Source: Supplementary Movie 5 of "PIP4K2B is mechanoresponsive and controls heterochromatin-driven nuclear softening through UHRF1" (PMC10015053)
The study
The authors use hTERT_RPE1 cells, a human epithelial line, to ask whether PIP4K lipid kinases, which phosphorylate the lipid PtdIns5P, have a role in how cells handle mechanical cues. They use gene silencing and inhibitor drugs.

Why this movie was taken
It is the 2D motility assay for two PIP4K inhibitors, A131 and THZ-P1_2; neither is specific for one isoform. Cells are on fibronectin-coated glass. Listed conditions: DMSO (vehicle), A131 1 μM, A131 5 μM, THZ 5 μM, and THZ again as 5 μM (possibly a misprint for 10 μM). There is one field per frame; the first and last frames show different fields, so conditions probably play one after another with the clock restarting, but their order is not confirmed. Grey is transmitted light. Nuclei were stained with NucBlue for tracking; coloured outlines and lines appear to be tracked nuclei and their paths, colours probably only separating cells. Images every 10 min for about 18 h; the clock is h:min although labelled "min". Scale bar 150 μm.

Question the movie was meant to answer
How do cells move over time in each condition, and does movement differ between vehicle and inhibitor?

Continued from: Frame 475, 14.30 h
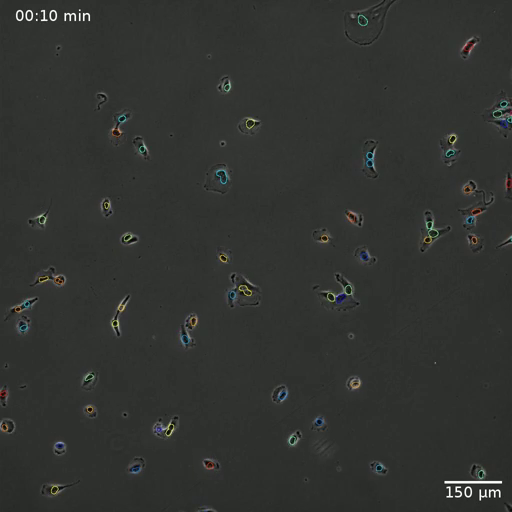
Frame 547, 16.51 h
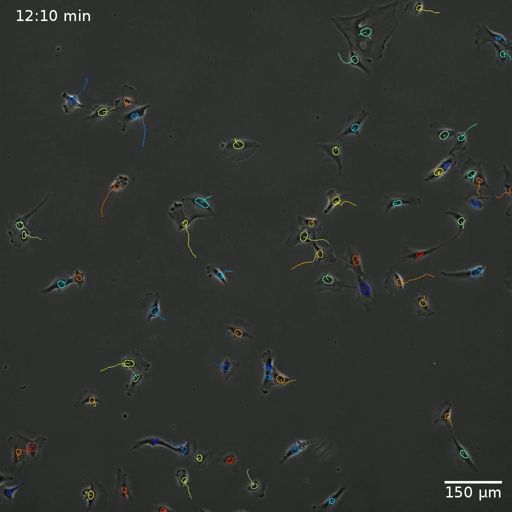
In 10 μM THZ-P1-2 the cells polarise strongly and migrate like vehicle: about 14-18 µm in a typical hour, about as in DMSO and well above the 5 μM THZ cells, with no widespread rounding. The doubled dose has therefore not slowed this field at all. One cell ran about 250 μm from 8:10 to 12:10 into the upper-left group, fastest before 10:10, so protrusion and rear release are well coupled. Another crossed roughly 300 μm in ten hours to the large top cell, whose rounded lamella became angular and concave around that contact while its nucleus hardly moved.

Tethers are still seen. Two members of the central trio stood about 145 μm apart on a thin process by 4:10, then drew back to about 90-100 μm by 12:10, probably through contraction rather than passive stretching. On the right, mitosis is quick: a cell rounded by 3:40 and cleaved by 4:10, and the two daughters later separated along a long strand, perhaps late abscission. The curled strand swung across to a neighbour and was gone by about 2 h, so it was probably stuck debris rather than a process, and one two-nucleus profile resolved into two cells.

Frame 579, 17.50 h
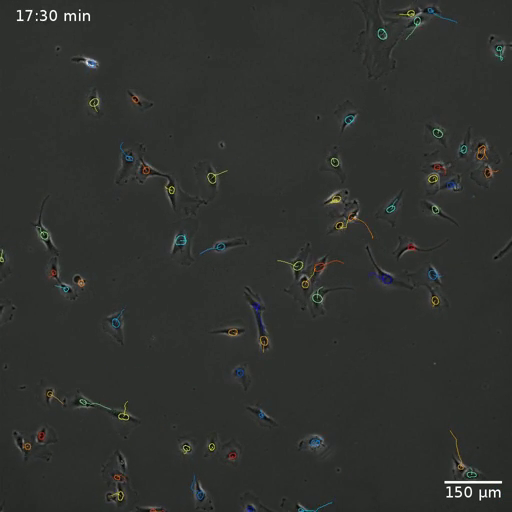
By the end of this 10 μM THZ-P1-2 run, front choice, rear release and division all still work, and typical hourly movement is still about 16 µm, the same as vehicle. Another central trio stretched until two nuclei stood about 100 μm apart at 14:00; the strand had gone by 14:50, but members later regrouped with a newcomer. Such loss of contact followed by re-attachment lets cells move without dispersing.

Contact also seems to redirect fronts. The small neighbour crawled roughly 190 μm to the other side of the large top cell, which lost its concave edge and spread a broad, ruffled lamella into the space vacated. Another cell met a neighbour, then left in the opposite direction, as in contact inhibition of locomotion.

At the left, one cell rounded by 14:50 and was two spreading cells by 16:40, so mitosis finishes promptly; its round neighbour remains compact, fate unclear. This field therefore shows no motility defect, even though the lower THZ dose did. Weak exposure in this well, plating differences or field-to-field variation could each explain the mismatch, and one field cannot separate them.

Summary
RPE1 cells crawl by coupling integrin adhesion to actin-driven protrusion at a chosen front and myosin-driven release at the rear. PIP4K could tune this by consuming PtdIns5P, but the movie does not measure lipids. A title card precedes every field, so the order is DMSO, A131 1 and 5 μM, THZ-P1-2 5 and 10 μM. In DMSO (0-3.2 h movie time), cells moved about 16 µm in a typical hour throughout, reversed, exchanged neighbours and divided within an hour of rounding. In 1 μM A131 (3.6-6.8 h), movement fell over about 6 h to a third of vehicle; in 5 μM A131 (7.2-10.4 h), it was low from the start. Some A131 cells stayed round for 2.5-5 h and flattened undivided. In 5 μM THZ-P1-2 (10.7-13.9 h), cells elongated, trailed tethers and slowed from about 12 to 7 µm in an hour, although some still moved 100-150 μm. In 10 μM THZ-P1-2 (14.3-17.5 h), cells moved and divided like vehicle. Where travel was limited, the failing steps seemed to be sustaining one front and releasing the rear, rather than adhesion or protrusion themselves.

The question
Partly answered. In five hours a typical nucleus ended about 56 µm from its start in DMSO, 22 µm in 1 μM A131, 20 µm in 5 μM A131, 31 µm in 5 μM THZ and 56 µm in 10 μM THZ. Both A131 fields and the lower THZ field are thus clearly less mobile than vehicle, the higher A131 dose acting sooner more than deeper. The 10 μM THZ field matches vehicle, which argues against a simple dose-dependent THZ effect and weakens the case that PIP4K loss alone slows cells. With one field per condition, drifting bodies and merged nuclei, replicate fields are needed before calling this a drug effect.

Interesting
First, cells in 5 μM THZ lengthened from about 65 to 90 µm, and some grew processes while their nuclei stayed put (13.37 h); this was not sustained at 10 μM. Protrusion may be uncoupled from contraction. I am confident of the shapes, unsure of a drug cause. Measuring phospho-myosin and traction force, with PIP4K silencing and rescue, would test this.

Second, in both A131 fields attached cells rounded, stayed spherical for hours and flattened without dividing (for example 3:00-8:00 at 1 μM and 4:00-9:40 at 5 μM), while vehicle cells cleaved within an hour. Mitotic arrest with exit is likely for these. That is notable because in other work A131 arrested transformed fibroblasts in mitosis while normal ones mostly stopped at G1/S (PMC5736559). Live chromatin and tubulin markers would confirm it and show whether PIP4K is involved.

Third, irregular strands without a nucleus lie between cells in 5 μM A131 (9.00 h). Those I followed drifted in and settled on the glass, and in 1 μM A131 a similar strand arrived detached and stuck to a cell, looking like a long tail. They are probably debris or cell remnants rather than retraction fibres; a membrane label would settle this.

